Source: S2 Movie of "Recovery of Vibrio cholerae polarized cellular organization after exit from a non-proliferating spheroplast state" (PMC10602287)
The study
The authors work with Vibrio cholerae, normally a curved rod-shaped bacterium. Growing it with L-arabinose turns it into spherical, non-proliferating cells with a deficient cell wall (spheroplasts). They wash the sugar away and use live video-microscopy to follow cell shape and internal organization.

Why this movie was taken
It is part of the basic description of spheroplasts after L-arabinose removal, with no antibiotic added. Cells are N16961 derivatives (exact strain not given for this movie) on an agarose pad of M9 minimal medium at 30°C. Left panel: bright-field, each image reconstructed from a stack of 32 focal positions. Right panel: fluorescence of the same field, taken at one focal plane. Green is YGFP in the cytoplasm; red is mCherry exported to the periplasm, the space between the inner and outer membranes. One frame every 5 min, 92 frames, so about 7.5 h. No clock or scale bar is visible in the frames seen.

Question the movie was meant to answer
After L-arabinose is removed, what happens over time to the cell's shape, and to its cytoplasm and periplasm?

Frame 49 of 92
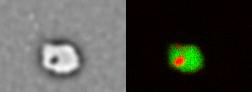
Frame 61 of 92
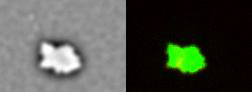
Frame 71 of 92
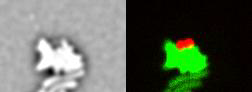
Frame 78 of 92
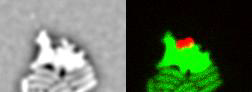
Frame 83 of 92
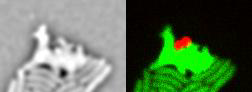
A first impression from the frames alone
The two lips of the engulfed pocket may become the cell's two main branches. Seen: the cytoplasm closes around the mCherry pocket from both sides (about frames 40-45). The refilled side then develops one sharp corner by frame 47 and a second, toward the base, by about frames 53-58. Followed forward, the first corner is the lobe that becomes the long finger (71-92), and the second is the basal lobe that spreads along the microcolony. The earlier polygon corners away from the pocket round off before this, so they do not found the lobes. Inference: membrane re-apposition at the pocket's rim may leave patches of wall or wall-synthesis machinery that set later growth sites, so the geometry of engulfment could pattern branching. The notes describe the corners and the branches but do not link them.

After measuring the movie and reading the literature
Pocket side, not pocket lips, grows longest
In five filmed round Vibrio cells that swallow a pocket of surplus periplasm, the longest early outgrowth comes from the pocket's side, clearly so after closure in four of the five, but the pocket's two lips do not each become a branch.

Against the claim first: each lip becoming a branch is seen in none of the four other engulfing cells, and in S2 only the lower lip lies near a lobe. The causal tests (wall or MreB label at the pocket rim, an unselected count of branch angles) cannot be run on these movies.

In S2 the cell closes around the pocket at frames 43-44 and two lobes flank that place. Corner tracking shows that the upper lobe, later the long finger, begins as a separate shoulder about 10 pixels from the lip tip, while that tip still exists. The lower lobe is about 4 pixels from the lower lip tip and descends from a corner older than the pocket. The seam becomes the notch between them. A corner far from the pocket also survives from frame 1 to 68 and sharpens. After frame 70 neighbours touch the cell and the image saturates, so the basal branch cannot be followed.

In S1, S3, S28 and, by eye, S13, the lips merge into one projection. In S3 and S13 that end later carries a finger and a stump.

A weaker pattern remains. The farthest tip is on the pocket side in 5 of 5 cells, within about 50 degrees, at three thresholds. Since closure itself adds material there, I measured lengthening after closure: the pocket side leads clearly in 4 of 5 (13.4 v 5.6, 21.3 v 4.8, 19.2 v 2.2 and 13.1 v 8.9 pixels). S2 is equivocal, 5.4 v 4.4, with the order reversing in some settings. S1 has only about half of its new area on that side; S28 grows strongly at the back too; S13 and S28 lack drift correction. In the figures, 3A and 4A look consistent, while 3C shows two similar arms. S8 branches with no pocket.

Mechanism is inference. In one cell PBP1a is about 2.4-fold enriched on the pocket side, then evens out while the branch extends. The paper reports PBP1a at the leading edge and that A22 or mecillinam permits engulfment but not elongation, so engulfment alone is not sufficient.

The nearest opened work is B. subtilis rods arising from local bulges. What is new is only the spatial link in five author-selected cells; no statement of it was found in the source text read. Scoring branch angle against pocket angle in the 820 recorded recovery events would settle it.

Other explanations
(a) Any local bulge grows by self-reinforcing rod synthesis; the pocket is only one source. For: remote corners persist and grow in S2 and S1; S8 branches without a pocket; B. subtilis precedent. Against: front tip in 5/5. 0.4 as the whole account. (b) Closure geometry: refilling the swollen side makes it protrude at once. For: 0.99-1.00 of outgrowth already lies within 60 degrees of the pocket at closure in 4 cells (S1 0.56). Against as the whole account: further front lengthening in 4 of 5; S2 cannot separate them. Contributor, 0.6. (c) Inherited pole sets the axis. For: HubP foci opposite the pocket in S28, n=1, and the paper's statement that foci are never at the excess. Against HubP itself as cause: delta-hubP cells recover like wild type. 0.2. (d) Selection: authors chose showy cells. Untested, cannot be excluded. (e) Artefact of threshold or drift: unlikely in S1 and S3 (registered, three thresholds); S13 and S28 have no fiducial and are uncorrected. (f) Each lip becomes one branch: 0.05.

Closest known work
PMC10602287 (source, opened): same movies, engulfment, PBP1a at the leading edge, Rod-complex-dependent branching. PMC5854468 (opened, passages): B. subtilis spheres regenerate rods from small local bulges, with curvature maps and MreB rings at bulge necks; same local logic, but Gram-positive with no engulfed periplasm. What is left as new: only the spatial link, in five cells, between a completed pocket and the longest outgrowth. PMC6463199 (E. coli giant protoplasts), PMC4401780 and PMC8092314 (V. cholerae spheres, aPBPs): search openings only, not opened. Source refs 37, 38 and 49 were not found by search, so earlier reporting there is not excluded.

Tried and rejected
Lip-to-branch mapping: fails in 4 of 4 other cells and for the upper lip in S2. Rounding of remote corners: false in S2. Lasting PBP1a mark at the branch: ratio 1.07 at frame 86, 0.93 at 92, against it. First S2 post-closure run discarded: the chained fiducial tracker ran away (shift -9,-7, correlation 0.29); the bounded rerun is a check, and remains equivocal (front 2.7-6.0 px, back 2.2-5.4 px, about the pre-engulfment centre). In S1 only 0.50-0.57 of outgrown area lies in the front third. S28 has a strong second outgrowth at the back (8.9 px, 1.88 radii). My earlier 'within 30 degrees' was too tight: S3 is at 47. Failed-engulfment movies not opened (movie limit used).

